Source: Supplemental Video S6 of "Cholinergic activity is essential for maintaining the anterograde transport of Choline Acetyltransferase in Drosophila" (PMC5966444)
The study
The authors follow choline acetyltransferase (ChAT), the soluble enzyme that makes acetylcholine, in axons of lch5 (lateral chordotonal) sensory neurons of dissected third-instar larvae with the nervous system intact. They test what the motor Kinesin-2 and cholinergic activity do in its transport.

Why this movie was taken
It is the bungarotoxin (BTX) condition of a drug test. BTX (125 nM) blocks nicotinic acetylcholine receptors on postsynaptic neurons. Larvae are wild-type, with GFP-ChAT driven by chaGal4. Four panels, top to bottom, show neurons at 76, 77, 78 and 79 h after egg laying. Pseudocolour gives GFP-ChAT intensity (bar 0 to 3, black/blue low, red/white high). The assay is FRAP: a roughly 10 µm axon stretch next to the cell body (presumably the white box) is imaged for 0.5 s, bleached for 1 s, then followed. 10 frames per second; printed clock 0.0 to 9.9 s. Scale bar 10 µm.

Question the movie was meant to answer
With BTX present, how does GFP-ChAT fluorescence return to the bleached axon stretch, and does this differ between the four ages?

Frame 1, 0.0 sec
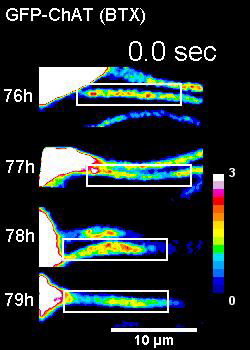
The lch5 neurons are stretch-sensing cholinergic cells. Each cell body makes ChAT, and the axon carries this soluble enzyme toward central terminals, where it synthesizes acetylcholine. Diffusion alone would be too slow over that distance, and the study tests how far the motor Kinesin-2 supplies the drive. BTX blocks nicotinic receptors on the postsynaptic partners, so any effect on these axons would probably come back indirectly, through circuit activity or a retrograde signal. Bleaching the first stretch of axon, about 12 µm by the scale bar, will show how new enzyme enters: a peak or steep front moving out from the soma would suggest directed flow, whereas graded filling from both ends would fit diffusion, which can matter over so short a stretch.

The system is still unbleached. The somata hold a large GFP-ChAT reservoir, beyond the display range, and every boxed axon already contains enzyme at much lower levels. Its distribution is uneven: small local peaks at 76 h, a high level near the soma at 77 h, and a broad mid-segment enrichment at 78 h, with a weaker one at 79 h. These may be clustered enzyme or simply thicker axon; the distal fading at 78 and 79 h may reflect axons leaving focus. One frame cannot show movement.

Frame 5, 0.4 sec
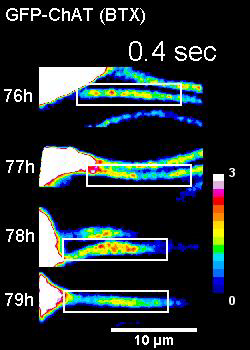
The axons remain in their unbleached state, with no sustained gain or loss of GFP-ChAT at any age, so the pool in each boxed stretch is roughly steady over 0.4 s. This is the baseline for judging recovery. It does not mean the enzyme is still, because balanced entry and exit would look the same.

The small peaks at 76 h, which I listed as possible clusters, appear, fade and reappear at different places between frames without a consistent direction. They are better read as detector noise or brief fluctuations than as travelling cargo; at roughly 1 µm/s, typical of kinesin motors elsewhere, cargo would move only about 0.4 µm here.

The high level near the soma at 77 h and the broad mid-segment enrichment at 78 and 79 h do persist. Freely diffusing enzyme should begin to smooth real concentration differences within seconds, so these profiles probably reflect axon thickness or focus, although a bound or continually replenished pool remains possible.

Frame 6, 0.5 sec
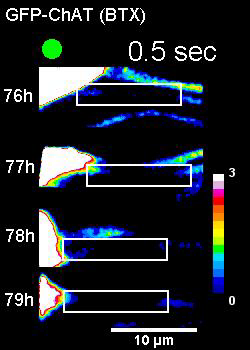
The bleach has destroyed GFP fluorescence in the boxed axons at all four ages, leaving most of each stretch near background. The ChAT itself has not left: dark enzyme presumably remains and may still be active, so from here brightness will report only the arrival of fluorescent enzyme.

The soma reservoir survives beside the emptied axon, creating a steep gradient of fluorescent ChAT. Weak signal remains for roughly 1.5 to 3.5 µm from the soma end, and also at the distal end, clearest at 77 and 79 h. Soluble enzyme could diffuse that far during the 1 s bleach, but weaker laser light at the box edges would leave the same pattern, so this is not yet evidence of recovery or directed entry.

Neighbouring axons also dim, strongly at 77 and 78 h, as do the soma margins and the axon just beyond some boxes. Stray bleaching probably explains the neighbours, with some outward exchange of dark enzyme possible within the same axon. These regions are therefore poor unbleached references.

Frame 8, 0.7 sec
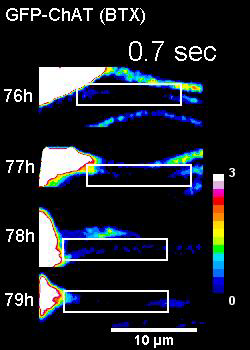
Fluorescent ChAT is probably beginning to re-enter the bleached axons, but only faintly. It does so from both ends: at 76, 77 and 79 h, weak signal at the distal end reaches about 1 to 2.5 µm into the box, while the soma-side patch gains little and at 76 h lengthens without clearly strengthening. Enzyme returning from the distal axon fits diffusion, since a soluble protein of this size could spread 1 to 2 µm in 0.2 s, whereas a kinesin would cover about 0.2 µm and run mainly outward from the soma.

At 78 h the soma-side patch also lengthens, from about 2.5 to 3.5 µm, and faint specks lie beyond it. The specks change place from frame to frame at the display threshold, so they are weak evidence of anything. They may be enzyme entering from the distal axon, which is largely invisible here and probably out of focus, or incompletely bleached enzyme, or some GFP recovering from a reversible dark state. With signals this close to noise, the ages cannot yet be ranked.

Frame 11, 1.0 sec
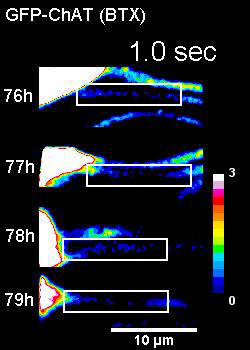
Fluorescent ChAT is now returning further into the axons, most visibly from the soma side. At 79 h the soma-side signal lengthens from about 2 to nearly 4 µm, while the distal patch hardly advances. The 79 h soma pays for this, or mixes with dark enzyme drifting back: its brightest area is about a quarter smaller than at 0.5 s, although a brief focus change could add to that. At 76 h faint broken signal extends from the soma past mid-box, with specks beyond, and at 77 h weak signal appears between the two ends.

This lead from the soma need not mean a motor: the soma holds far more fluorescent enzyme than the distal axon, so diffusion down that steeper gradient would cross the display threshold further in. A kinesin at about 1 µm/s would add only 0.3 µm.

The 78 h axon follows the same pattern. Soma-side signal now reaches about 5 µm, and a second faint patch lies at roughly 6 to 9 µm beyond a gap, possibly enzyme arriving through the poorly visible distal axon, or GFP dark-state recovery. All new signal away from the ends remains in the lowest intensity steps, so ages still cannot be ranked.

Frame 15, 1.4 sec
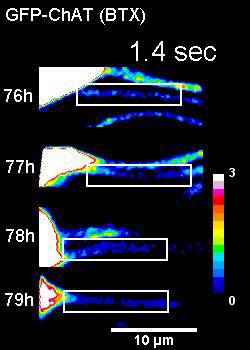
Fluorescent ChAT has now spread through most of each bleached axon, reaching roughly a fifth of the starting level. At 79 h the dark gap of roughly 4 µm narrows from both sides within 0.4 s to small breaks. A kinesin at about 1 µm/s would cover only 0.4 µm, so diffusion of soluble enzyme probably does most of this early filling. The display threshold exaggerates its speed, because enzyme already spread below it appears all at once.

The regions outside the boxes dim as the boxes fill. The axon just beyond the distal end drops further at 76 h and, near the display threshold, at 79 h, and the 79 h soma is at its smallest bright area. Fluorescent enzyme entering the box and dark enzyme leaving it would both do this, so the bleached stretch seems to exchange with its surroundings in both directions; a focus change could contribute at 79 h.

At 77 h the soma-side signal strengthens over the first 3 µm or so while distal signal extends inward, and the dimmed neighbouring axon refills too. At 76 h the broken signal becomes nearly continuous, strongest near the soma. The 78 h axon is also filled from the soma past mid-box, with its distal quarter sparse. Some directed transport could be hidden within this filling.

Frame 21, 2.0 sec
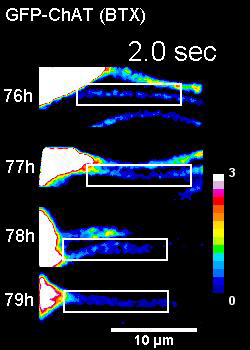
Fluorescent ChAT is still entering all four bleached axons, but more slowly: they now hold about a quarter of their starting level at 76, 78 and 79 h and a third at 77 h. At 77 h the soma margin and first few micrometres of axon brighten together and the interior gaps narrow, so the soma is probably refilling its own bleached edge while feeding the axon. At 78 h enzyme builds up from soma to mid-box, but the distal quarter stays nearly empty, which favours supply from the soma over dark-state recovery.

At 79 h signal is high near the soma and low and nearly even beyond, with no advancing peak, and it is steadily continuous from about 1.7 s. The 79 h soma has begun to regain bright area after its dip, as if enzyme from deeper in the cell body were refilling its tip. The axon just beyond the distal box edge stays dim at 76 and 79 h.

The 76 h axon gains little beside the soma but fills along the rest of its length, under its flicker. Slowing as gradients flatten fits diffusion, though a small motor-driven contribution would be hard to see over 0.6 s.

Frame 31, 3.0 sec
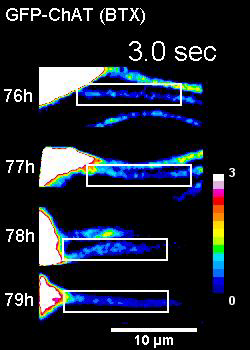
Fluorescent ChAT keeps building up in all four axons, along most of their length. Each gains about 7 to 8% of its starting level in this second. At 77 h enzyme thickens over roughly the first half of the stretch and the interior becomes nearly continuous; part of the dark space in this box is simply the gap between the axon and its neighbour.

At 78 h the gain is clearest from about 2 to 8 µm, where enzyme was also richest before the bleach. The enrichment grows in place rather than travelling outward. A freshly filled pool returning to the old profile favours a thicker or better-focused piece of axon, although local capture of arriving enzyme could look similar. The distal quarter gains only faint, intermittent signal.

The 79 h axon rises along its whole length, from the soma to the distal end. At 76 h the brighter spots shift without consistent direction, as they do in the neighbouring axon, but the axon as a whole gains evenly beneath them. Filling everywhere at once, without a peak leaving the soma, fits diffusion. Heterotrimeric kinesin-2 measured in worms moves at about 0.3 to 0.5 µm/s (PMC7018031), so such a motor would add only about half a micrometre here.

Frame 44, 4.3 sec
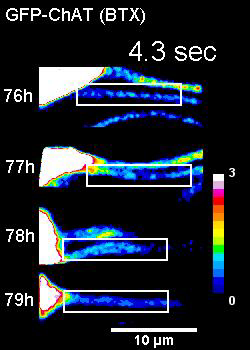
Fluorescent ChAT is still accumulating in every axon, now as a gradual gain in already filled stretches rather than an advance into empty axon. The 78 and 79 h axons gain most, each by about a tenth of its starting level. At 79 h the rise covers the whole stretch, interior as much as ends. At 78 h the axon fills more evenly from the soma to about 8 µm, with no moving peak, while the distal quarter stays sparse. The neighbouring axon is also richest in its middle, which favours a shared bend into focus over local capture of enzyme.

At 77 h all parts strengthen, most in the soma-side half, and the interior remains the least recovered part, so enzyme is still arriving from both ends. The 76 h axon gains chiefly in its middle and distal parts, and its level is now much the same fraction of the starting level from end to end.

This phase fits diffusion down flattening gradients. A kinesin-2 at 0.3 to 0.5 µm/s could have carried enzyme only 1 to 2 µm since the bleach, so the even rise at 79 h, or at 76 h far from the soma, is not easily its work. A directed contribution close to the soma remains possible.

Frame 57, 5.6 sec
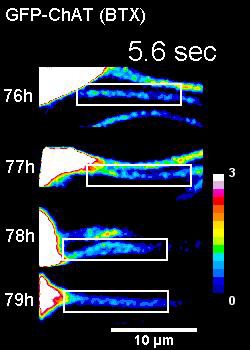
The axons are topping up stretches that already hold fluorescent ChAT, each by about 5% of its starting level. At 77 h the weak interior becomes better filled and the enzyme arriving from the two ends has met, giving a low but unbroken path along the axon; the dark patches left in the box lie mostly between this axon and its neighbour. The piece of axon beyond the distal end is not yet clearly brighter.

At 78 h the middle keeps its arched profile while rising slightly throughout, and faint enzyme reaches further into the distal quarter, though intermittently. The 79 h interior continues to gain, most around mid-axon. At 76 h the gain is real but falls in the soma-side half.

Even at 0.3 to 0.5 µm/s, a kinesin-2 could by now have carried enzyme roughly 1.5 to 2.5 µm, yet no axon shows a peak moving outward. That argues against a large synchronous packet, but not against sparse or intermittent Kinesin-2 transport. The slow rise could also reflect diffusion from bleach-depleted soma margins, or transient binding of ChAT.

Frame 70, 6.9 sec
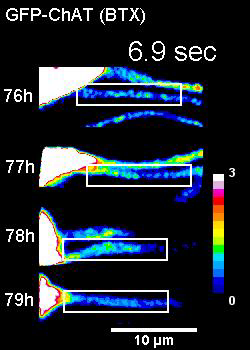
The axons are still gaining fluorescent ChAT slowly, and now most clearly at 79 h. There enzyme rises along the whole length, most just beyond mid-axon. This broad rise has no moving front, which fits the late phase of diffusive exchange with both ends, although a small focus shift could contribute.

At 77 h the soma-side half strengthens a little. The boxed axon remains continuous at low level, and apparent breaks in it come and go as flicker around a display step. At 78 h enzyme increases at mid-box, where it was richest before the bleach, but not beside the soma, while the distal quarter remains faint. The 76 h axon pauses, with no change beyond flicker.

If enzyme enters mainly from one end, diffusion over about 12 µm could plausibly take this many seconds, so the slow rise does not require a motor. Sparse Kinesin-2 transport or transient ChAT binding remains possible, and nothing yet separates the ages by mechanism.

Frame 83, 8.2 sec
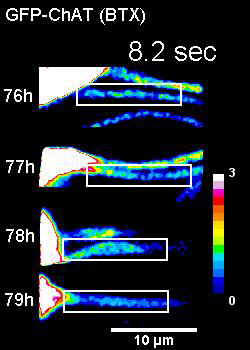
The axons are still filling, though more slowly than at first. The clearest gain is at 77 h, where enzyme rises along the whole stretch, most at the soma junction, and the axon beyond the distal box edge has recovered some signal too. The interior stays low but continuous, flickering around a display step. A soma edge that rises together with the axon suggests that the bleached soma margin is itself still refilling, which would slow supply to the axon.

At 78 h the middle and its distal shoulder become slightly fuller without the peak moving outward, while the distal quarter stays faint. The 79 h axon keeps its earlier gain and adds a little around mid-axon, which makes a brief focus shift less likely. The 76 h axon resumes a small rise along its length beneath the flicker.

All the axons are still well below their starting level. Flattening gradients would produce this slowdown, but so would a growing balance between entry and exit of transported or transiently bound ChAT. The ages still differ more in starting profile than in any visible mode of recovery.

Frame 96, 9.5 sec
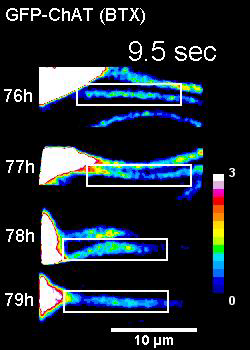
The axons now diverge: those at 76 and 79 h are still gaining fluorescent ChAT, the 77 h axon gains mainly beside the soma, and the 78 h axon has levelled off. The 76 h rise is the largest, about 6% of the starting level, and is spread along the stretch except beside the soma, so it is more than flicker. At 79 h enzyme increases mainly in the middle and beyond, although the single bright spot there is brief.

At 77 h enzyme builds up over the first 3 µm or so beside the soma. The high level is returning where it stood before the bleach, so the soma junction is probably refilling a thicker stretch of axon. Directed entry could also contribute, but no peak leaves the soma side and travels outward. The 78 h axon keeps its arched profile and faint distal quarter.

With BTX present, then, recovery follows a rise that starts fast and slows, without a travelling peak at any age. Diffusion explains most of this, with sparse Kinesin-2 transport still possible. With one axon per age and no untreated axons here, neither age dependence nor a BTX effect can be judged.

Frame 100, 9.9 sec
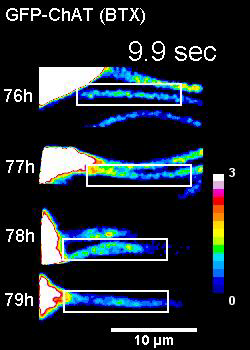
The axons end with recovery slowed but incomplete: fluorescent ChAT stands at about 54% of its starting level at 76 h, 68% at 77 h, 58% at 78 h and 61% at 79 h. Only the 77 h axon looks different from 9.5 s, with its weak interior slightly fuller. That interior was already continuous, so this is further topping up from the two ends rather than their first meeting. The soma junction fluctuates around its recent level while the next 2 µm or so holds enzyme more evenly. Flicker or diffusive smoothing could explain that, and it is too brief to count as a packet leaving the soma.

The 76, 78 and 79 h axons do not change beyond flicker over these 0.4 s. The 78 h distal quarter remains sparse, so recovery there cannot be judged well. There is still no evidence for a travelling peak, and sparse Kinesin-2 transport remains neither shown nor excluded.

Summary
The lch5 neurons make the soluble enzyme ChAT in their somata and supply it through the axon to distant terminals. Before the bleach (0.0 to 0.4 s), large soma reservoirs fed axons with steady, uneven GFP-ChAT profiles. The bleach, first seen at 0.5 s, erased most fluorescence in about 12 µm of axon but presumably left dark enzyme in place.

Fluorescent ChAT began returning from both ends by 0.7 s, most visibly from the soma; at 78 h the distal end is too faint to judge. Meanwhile the axon just beyond the box at 76 and 79 h, and the 79 h soma, dimmed further, as expected if fluorescent and dark enzyme exchange. By 2.0 s the axons held about a quarter (76, 78, 79 h) to a third (77 h) of their starting level. The rise then slowed smoothly, and the old profiles re-formed in place. Diffusion down flattening gradients explains most of this; sparse Kinesin-2 transport or transient binding could contribute.

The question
The movie answers this partly. With BTX present, fluorescence returns along a single slowing curve at all four ages, reaching about 54, 68, 58 and 61% of the starting level by 9.9 s (76 to 79 h; read from the stepped display scale, so approximate). The 78 h axon levels off after about 8 s; 76 and 79 h are still rising in the last interval. Recovery is graded from the soma at 78 and 79 h, more even at 76 and 77 h. No peak travels outward. Diffusion at about 4 to 6 µm²/s, with the ends of each stretch as observed, reproduces the filling, and adding steady drift hardly improves it. That is near the range quoted for average cytoplasmic proteins, 5 to 15 µm²/s (PMC7366827).

These are four single axons, so they cannot establish an effect of age, and a neighbouring axon touches the 77 h box. The study's untreated movie (Video S2), whose caption reports anterograde flow at 78 and 79 h, also fills from both ends without a visible travelling peak. Much of its starting signal exceeds the display range, so the effect of BTX cannot be judged from the two movies.

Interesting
1. Enzyme re-forms its earlier profile, notably the 78 h mid-axon arch (0.0, 6.9 and 9.9 s). The repetition is fairly certain; its cause is not. Axon thickness or focus is likeliest, local binding possible. Co-expressing a volume-filling red protein and taking the ratio would separate them.

2. The bleached stretch exchanges at both ends. Distal signal enters by 0.7 s (clearest at 77 and 79 h), while the axon beyond the box dims until about 2 s at 76 and 79 h. I am moderately confident, although weaker bleaching at the box edge and, at 79 h, a focus change could contribute, and outflow of dark enzyme would also dim the distal axon. Bleaching mid-axon, then comparing inflow from each side with free GFP and in Kinesin-2 mutants, would test for directional bias.

3. Recovery stays incomplete at all four ages after 9.4 s. This could reflect slow diffusion, a bound ChAT pool, or fluorescent enzyme lost from the soma margin and nearby axon. I cannot choose between them. Longer recordings, a second bleach of the same stretch and correction against a distant unbleached axon would help.

